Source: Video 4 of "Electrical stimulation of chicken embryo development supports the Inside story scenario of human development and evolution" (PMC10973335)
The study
The author applies brief, weak electric pulses to the heads of living chicken embryos at about day 3 of development (stages HH18-20) and films the tissue. Embryos are removed from the egg with the yolk sac, the amniotic sac is torn open to expose the head, and they are kept in buffer under a heating stage. Paired tungsten electrodes 500 µm apart are brought almost into contact with the midbrain region, then withdrawn.

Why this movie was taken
It compares the same stimulated head at two time points. It is an animation between two plates separated by 10 minutes, not a continuous time-lapse, so only a few frames are distinct and views may repeat. Single panel, greyscale, unstained, wild-type (ISABROWN) embryo; brightness is transmitted or scattered light, not a marker. The head appears to be in side view. The exact voltage, magnification, scale and which plate is earlier are not stated; no clock or labels are visible in the frames supplied.

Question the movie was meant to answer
Does the head differ in size, shape or position between the two time points, and if so, where and how?

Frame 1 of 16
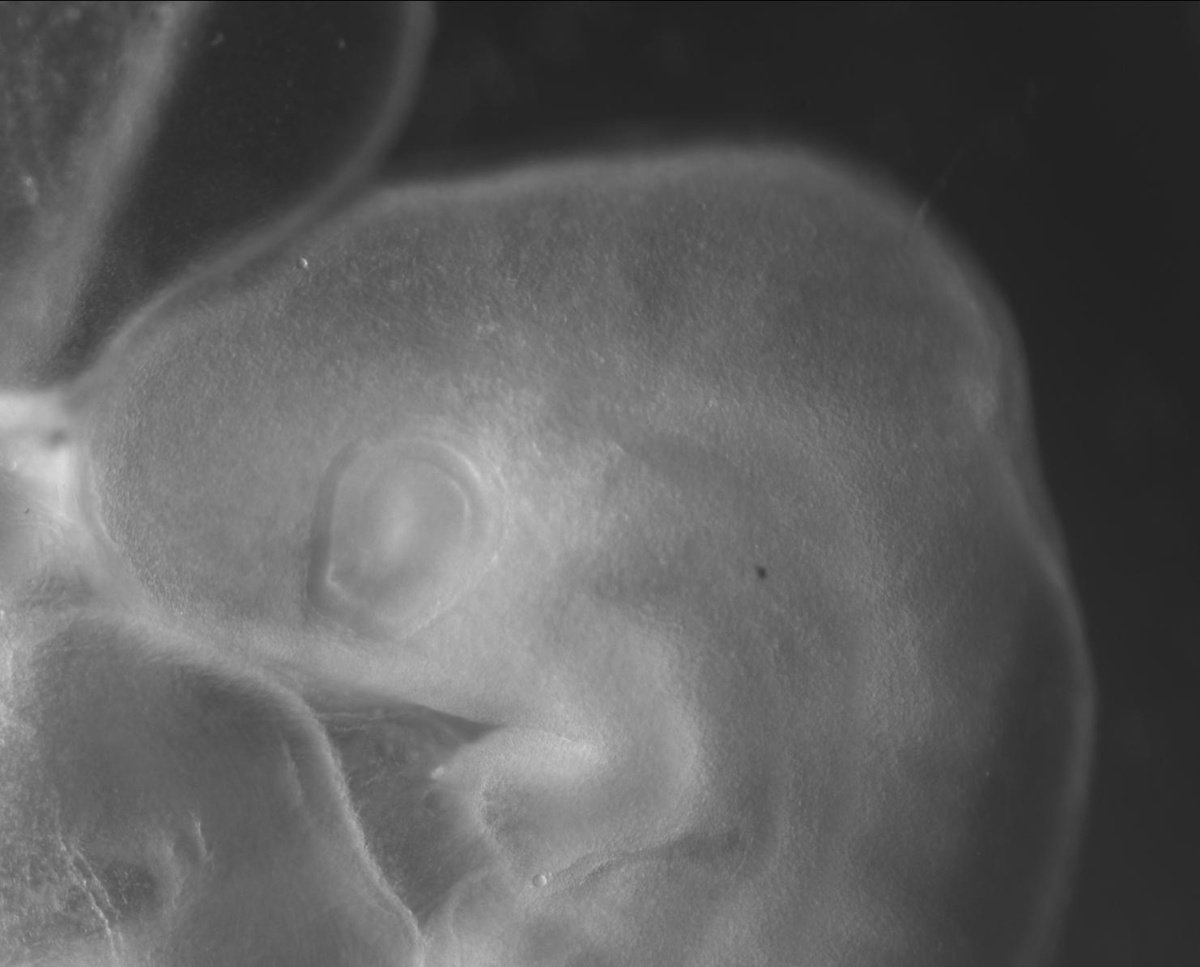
The embryonic chick head is, at this stage, a fluid-filled brain tube wrapped in loose mesenchyme and thin surface ectoderm. Its shape reflects a balance: cerebrospinal fluid pressure pushes the neuroepithelium outward, while the epithelium, mesenchyme and skin resist through stiffness and actomyosin tension. Growth normally reshapes it over hours, so a change within 10 minutes would more likely come from contraction, altered fluid pressure or passive movement than from cell division.

The vesicles are already distinct in this side view. The forebrain forms the blunt front end ahead of the eye, the midbrain arches over the top, and behind a shallow dip, probably the isthmus, the hindbrain bulges beneath a thin, translucent roof. The eye shows a rounded lens set within the optic cup, and the pharyngeal arches fold below it, probably the maxillary and mandibular prominences. Membrane, probably torn amnion, still meets the front of the head and could tether or pull it.

The experiment asks whether a pulse near the midbrain makes this tissue contract or shift. The outline here is smooth and rounded, with no obvious collapse or tear, so the vesicles appear still inflated. Whether this plate is the earlier or later one is unknown, so it serves only as a reference shape.

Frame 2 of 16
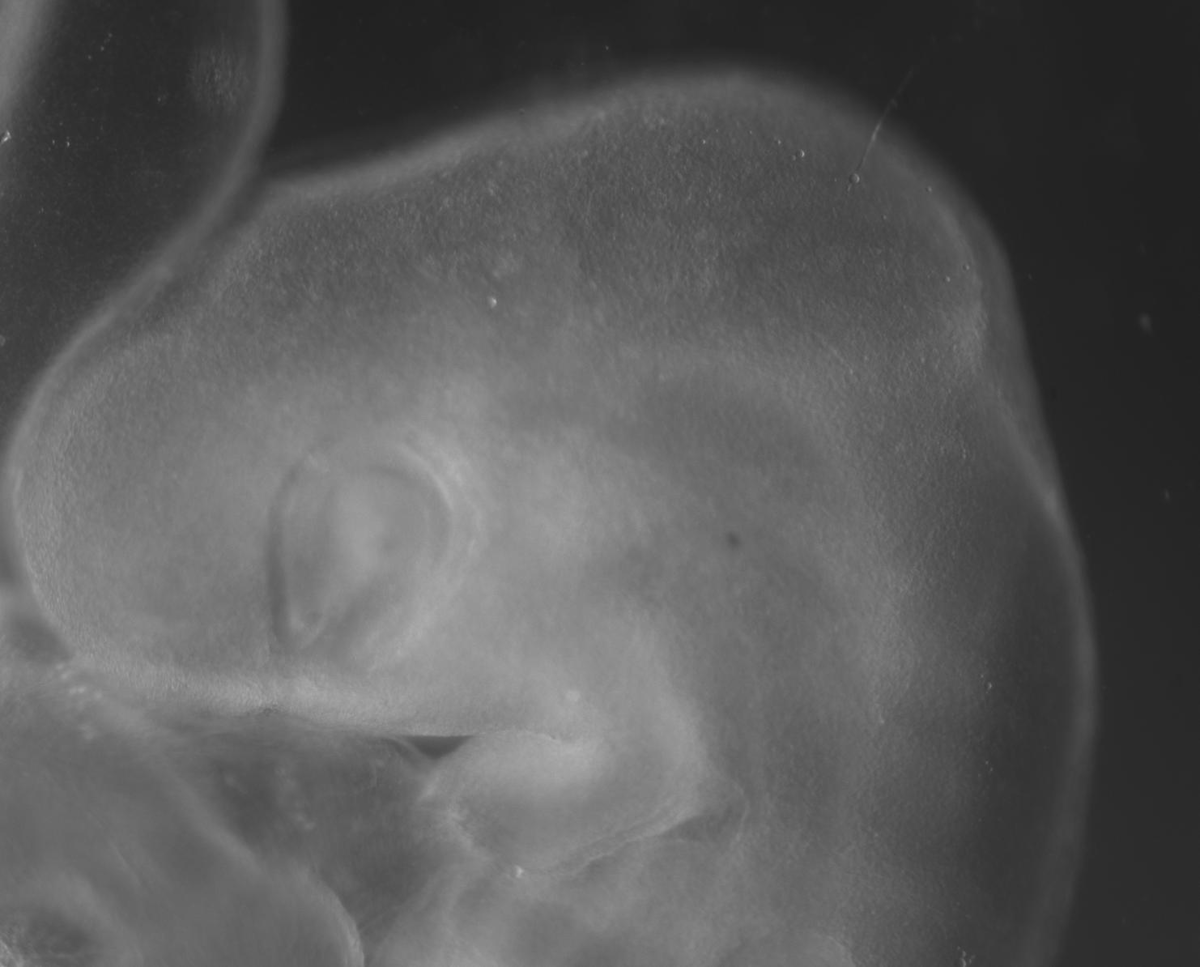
The two plates show the head in different shapes, so it has deformed as well as moved. Here the midbrain roof arches higher, the forebrain bulges farther forward of the eye, and the dip between the two vesicles is deeper. The hindbrain's outer contour stays nearly in place, and the isthmus and forebrain tip lie farther apart. That uneven displacement argues against a simple slide of the whole embryo.

The front of the head is also tipped down in the flexion direction: the forebrain's underside lies lower and closer to the pharyngeal arches, while the isthmus has swung up. The eye's profile is longer and about a sixth wider across the lens, tapering to a point below. Its ventral side carries the optic fissure, which in chick is still open well after this stage (PMC6606025), so a slight roll or focus change may have brought that notch into view.

Ten minutes is too short for growth by division to explain this. Active tension in the wall, redistributing fluid between vesicles, is a plausible cause; membrane pull, roll or a focus change could contribute. The frames do not show which plate came first. The author's title, brain shrinkage and rotation, would make this fuller, more flexed head the earlier one.

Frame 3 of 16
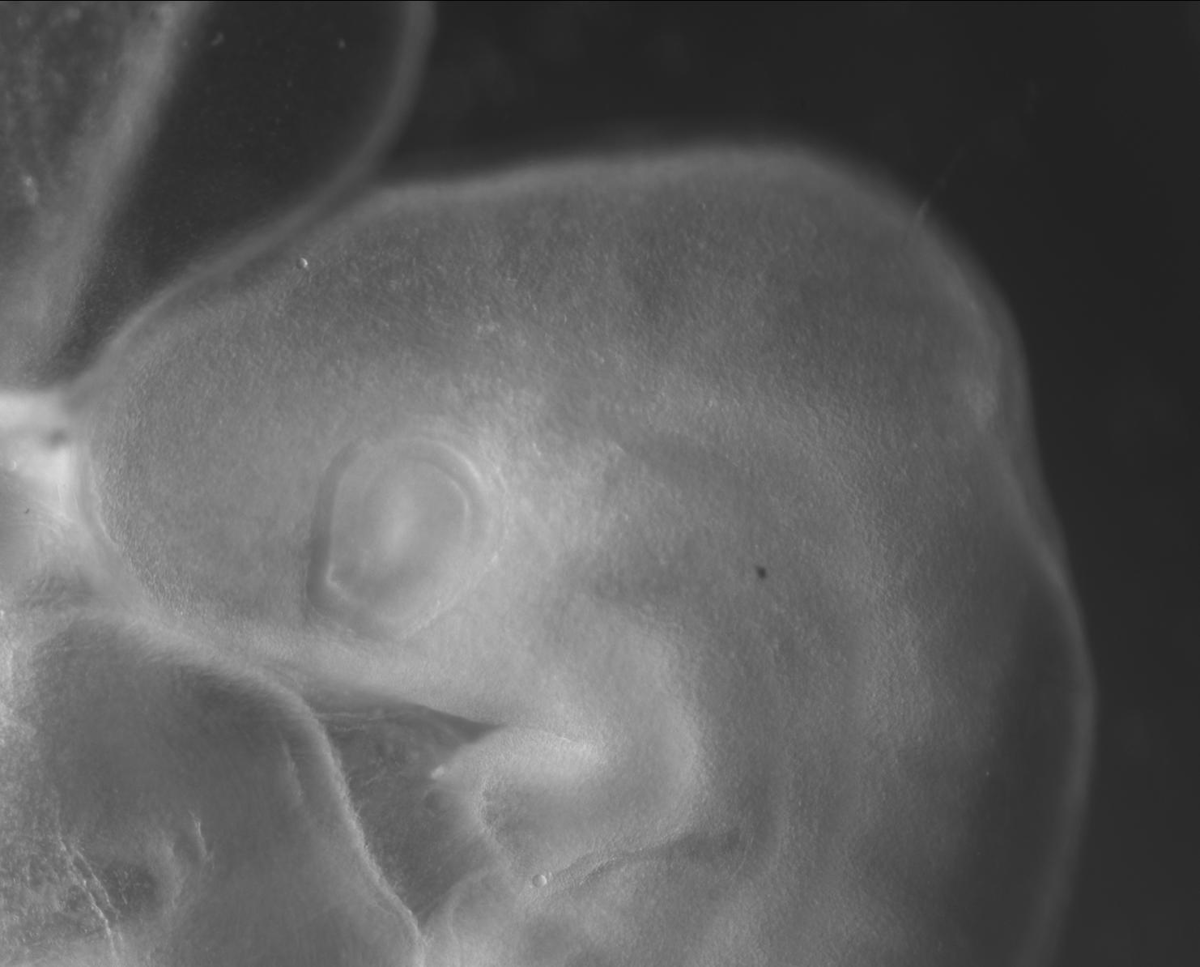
The head is back in its more compact shape. This is the first plate shown again, so the animation has looped, and it should not be read as the tissue recovering. The repeat still shows where the two states differ.

The midbrain accounts for most of the difference: its roof sits lower and flatter here, and closer to the eye. The forebrain reaches less far in front of the eye, and the groove between these vesicles is shallower. The hindbrain's outer contour barely changes, so the difference is concentrated in the front of the brain tube, near where the electrodes were applied.

Smaller midbrain and forebrain profiles without wrinkles or tears would suit a wall that tightens around its fluid, pushing some toward the hindbrain or spinal canal, but neither tension nor flow is visible. The eye's profile is also smaller and blunter below, so some roll is likely. The forebrain is tipped upward, widening the gap above the pharyngeal arches: relative to the other plate this is a retrograde rotation, a partial unbending of the head. The membrane against the forebrain has shifted too, and could have pulled or simply followed.

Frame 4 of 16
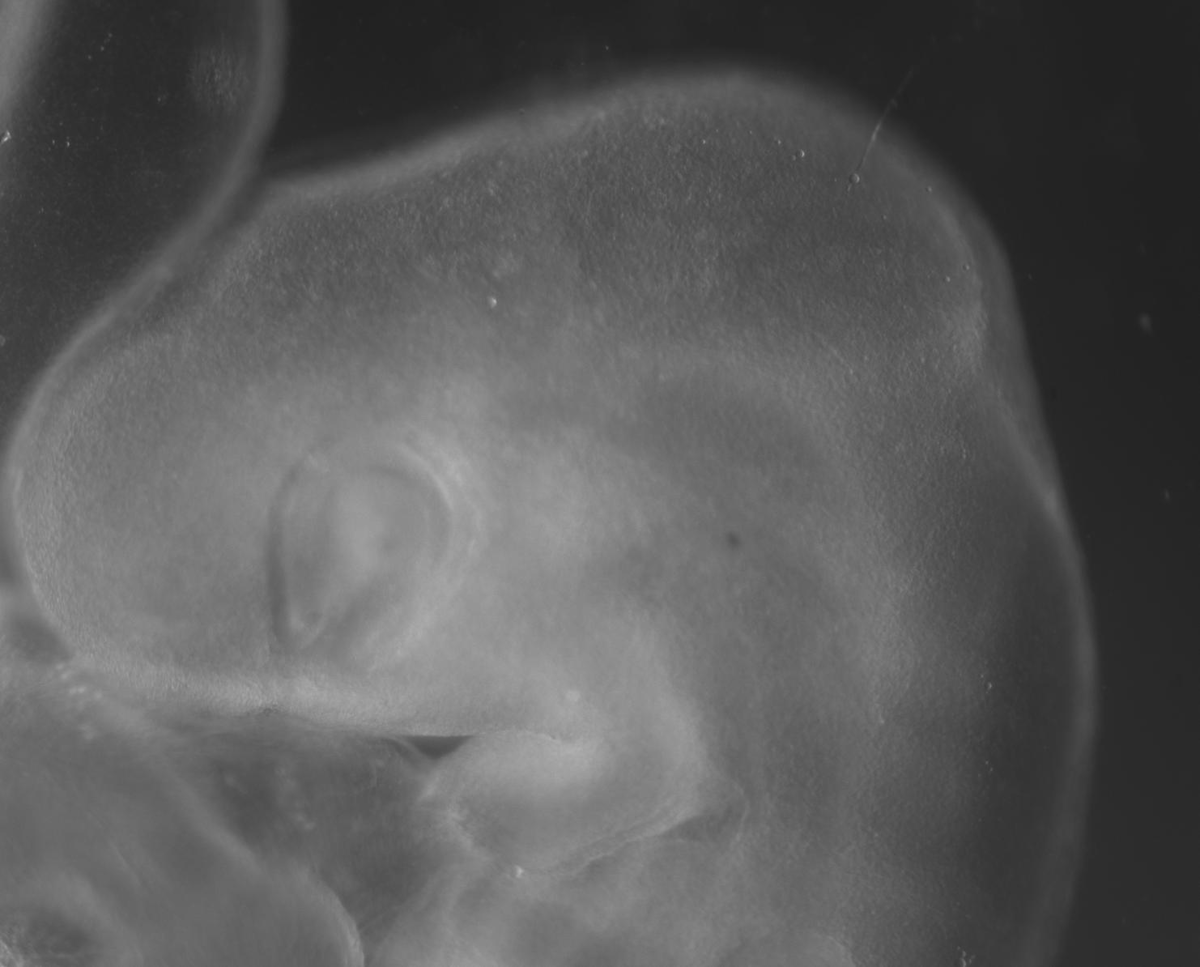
The head is again in its larger-profile state, the second plate repeated, so this is the animation alternating rather than a second round of swelling. The repeat gives no evidence of rhythmic movement or reversibility.

The landmarks support real deformation: the midbrain roof lies between an eighth and a fifth farther from the eye than in the compact plate, depending on the roof point taken, while the isthmus lies less than a tenth farther and the forebrain tip roughly a tenth. Simple sliding or uniform enlargement would not give such unequal spacing. Higher fluid pressure or a slacker wall in this state could do so, because a thin midbrain roof should yield readily, though roll could still exaggerate it.

The forebrain is smoothly rounded here, whereas in the compact plate it narrows toward the membrane contact. That weakens the idea that the membrane draws the forebrain forward, although it could restrain it in the compact state. Tissue below the forebrain has also shifted, so body or neck movement probably contributes.

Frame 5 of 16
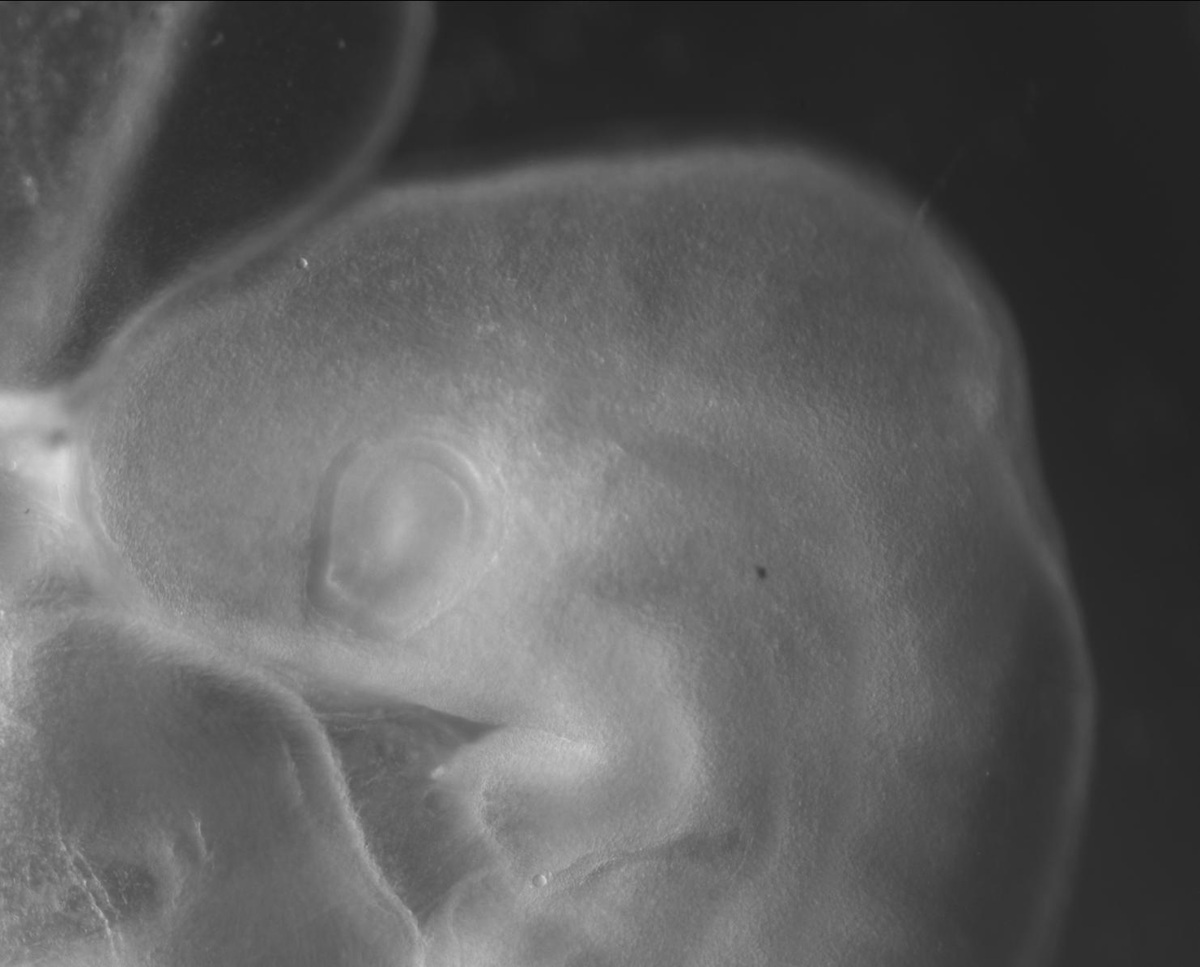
The head is back in its compact-profile state, so this is another repeat, but it helps separate tilting from shrinkage. The line from the eye to the isthmus differs by about five degrees between plates, with the eye and forebrain carried upward here, while the mandibular arch and hindbrain contour stay nearly in place. The front of the head has therefore probably rotated backward relative to the hindbrain, in the direction that opens the head's flexure.

A dark spot behind the eye also changes direction, but it is a weak guide. It moves somewhat differently from the tissue a short way off, and it may be a speck rather than part of the embryo.

Tilt explains part of the midbrain difference. The remaining flattening of the roof could still reflect wall tension or fluid displaced from the vesicle.

The tissue below the forebrain lies closer here, and bright material abuts its tip. Contact or neck bending may therefore push the forebrain up and back, without any contraction of its own wall.

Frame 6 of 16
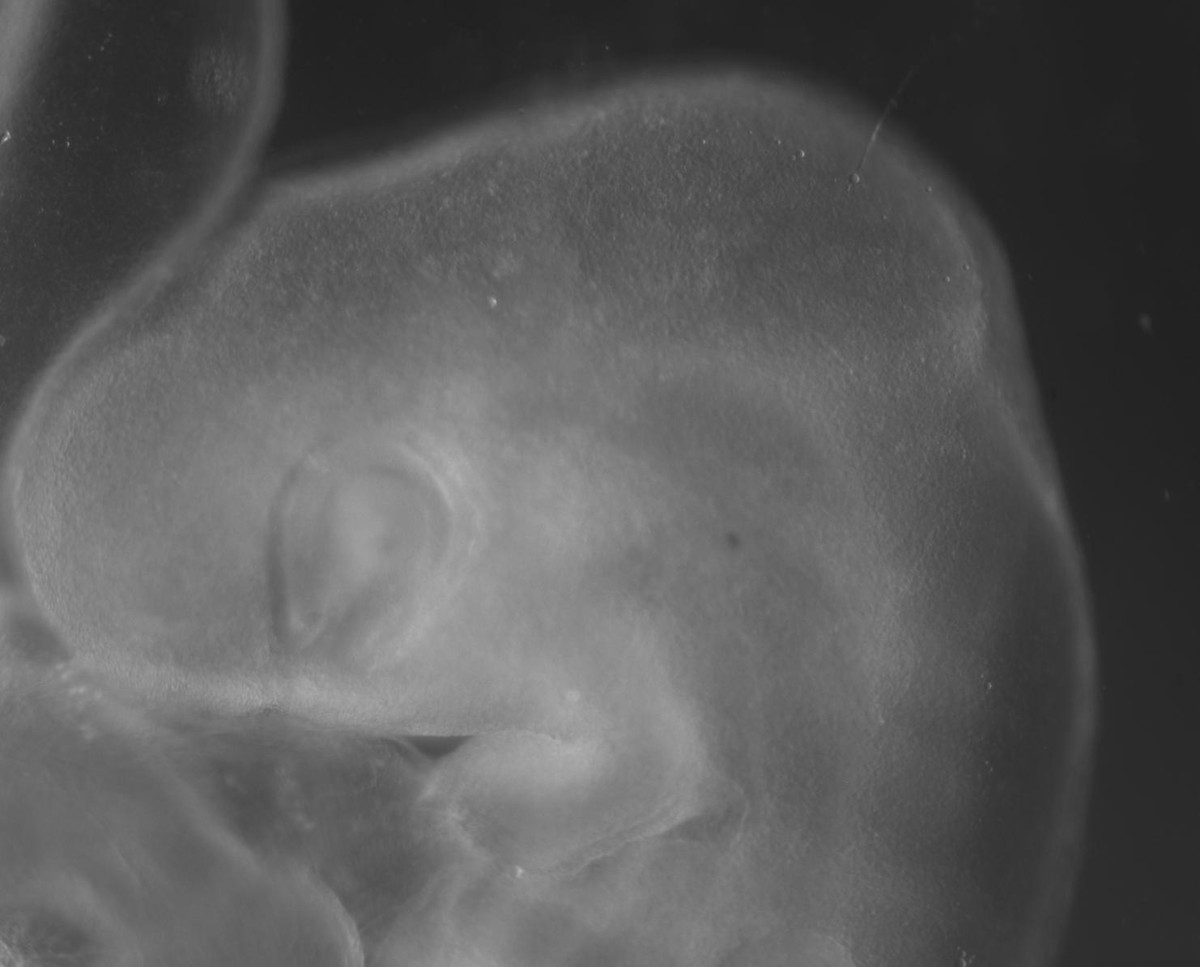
The head is again in its larger-profile state, so the alternation adds no new response, but it allows a test of how much of the midbrain difference is tilt. Measured between its two bounding grooves, the midbrain's base is roughly a tenth longer here, and its roof arches about a fifth higher above that line. Rotation within the plane of view cannot change those lengths, so tilt alone is not enough. The front groove is less certain, because the membrane crosses the outline there.

A midbrain enlarged along both axes would suit a vesicle holding more fluid under a more relaxed wall, with the compact state produced by wall contraction or fluid loss. The mandibular arch keeps its size and place, so the whole embryo has not simply been enlarged in view. However, the eye is also larger in profile, more pointed below and softer in focus here, which suggests roll or a depth change that could exaggerate the midbrain's profile. A side view cannot establish its volume.

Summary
The day-3 chick head is a fluid-filled brain tube whose shape reflects fluid pressure pushing outward against tension and stiffness in the neuroepithelium, mesenchyme and skin. The movie samples this balance only twice, 10 minutes apart. Odd frames show a compact head, even frames an expanded-looking one, and the same two plates repeat to the end. Their alternation is repetition, not pulsation or recovery.

Between these states the midbrain changes most. In the larger state its roof arches about a fifth higher and its base is roughly a tenth longer. The forebrain extends about a tenth farther from the eye, while the hindbrain's outer contour barely moves. In the compact state the front of the head is also tipped back by about five degrees, opening its flexure. The frames carry no order, but the author's title, "simultaneous brain shrinkage and rotation", implies that the compact, retrograde state came second. Ten minutes is too short for division-driven growth to explain this. Wall contraction with fluid redistribution is plausible, but bending, roll and contact with neighbouring tissue probably contribute. Neither tension nor flow was measured.

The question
Yes, the head differs in size of profile, shape and position, as frames 1 and 2 show and later pairs repeat. The midbrain and forebrain have larger profiles in frame 2, the groove between them is deeper, and the gap between forebrain and pharyngeal arches is narrower. From frame 2 to frame 1 the head rotates in the retrograde direction, while the mandibular arch stays nearly in place.

The movie answers "whether" and "where" clearly, but "how" only partly. In-plane rotation cannot account for the midbrain's changed dimensions, but roll and focus could exaggerate them. Nor can it show that stimulation was the cause. The author's other movies report retrograde rotation after handling alone (Supplementary Video 19), and brain shrinkage with retrograde rotation in a bleeding embryo (Supplementary Video 12), so handling or falling blood pressure are alternatives to an electrically triggered contraction.

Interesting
1. The midbrain and forebrain profiles change far more than the hindbrain contour. The thin hindbrain roof might be expected to bulge if it received displaced fluid, so fluid may go elsewhere, or the profile change may partly be roll. Confidence: moderate for the pattern, low for cause. Test with volumetric imaging, ventricular pressure recording and tracer dye.

2. The eye's profile is longer, wider across the lens and more pointed below in the larger state. The optic cup may be stretched along with the head, or the eye may have turned so that its ventral optic fissure, still open at later stages in chick (PMC6606025), comes into view. Confidence: high for the changed profile, low for true deformation. Test with three-dimensional imaging of lens and cup, with and without myosin inhibition.

3. The tissue beneath the forebrain, possibly heart or body wall, shifts between plates. Heartbeat phase, heart tone or neck bending could therefore move the head; the author reports brain dilation and flexion when heart tone rises (Supplementary Videos 8-10). Confidence: high for the shift, low for identity and mechanism. Test with continuous, heartbeat-gated filming, sham stimulation and removal of the membrane attachments.

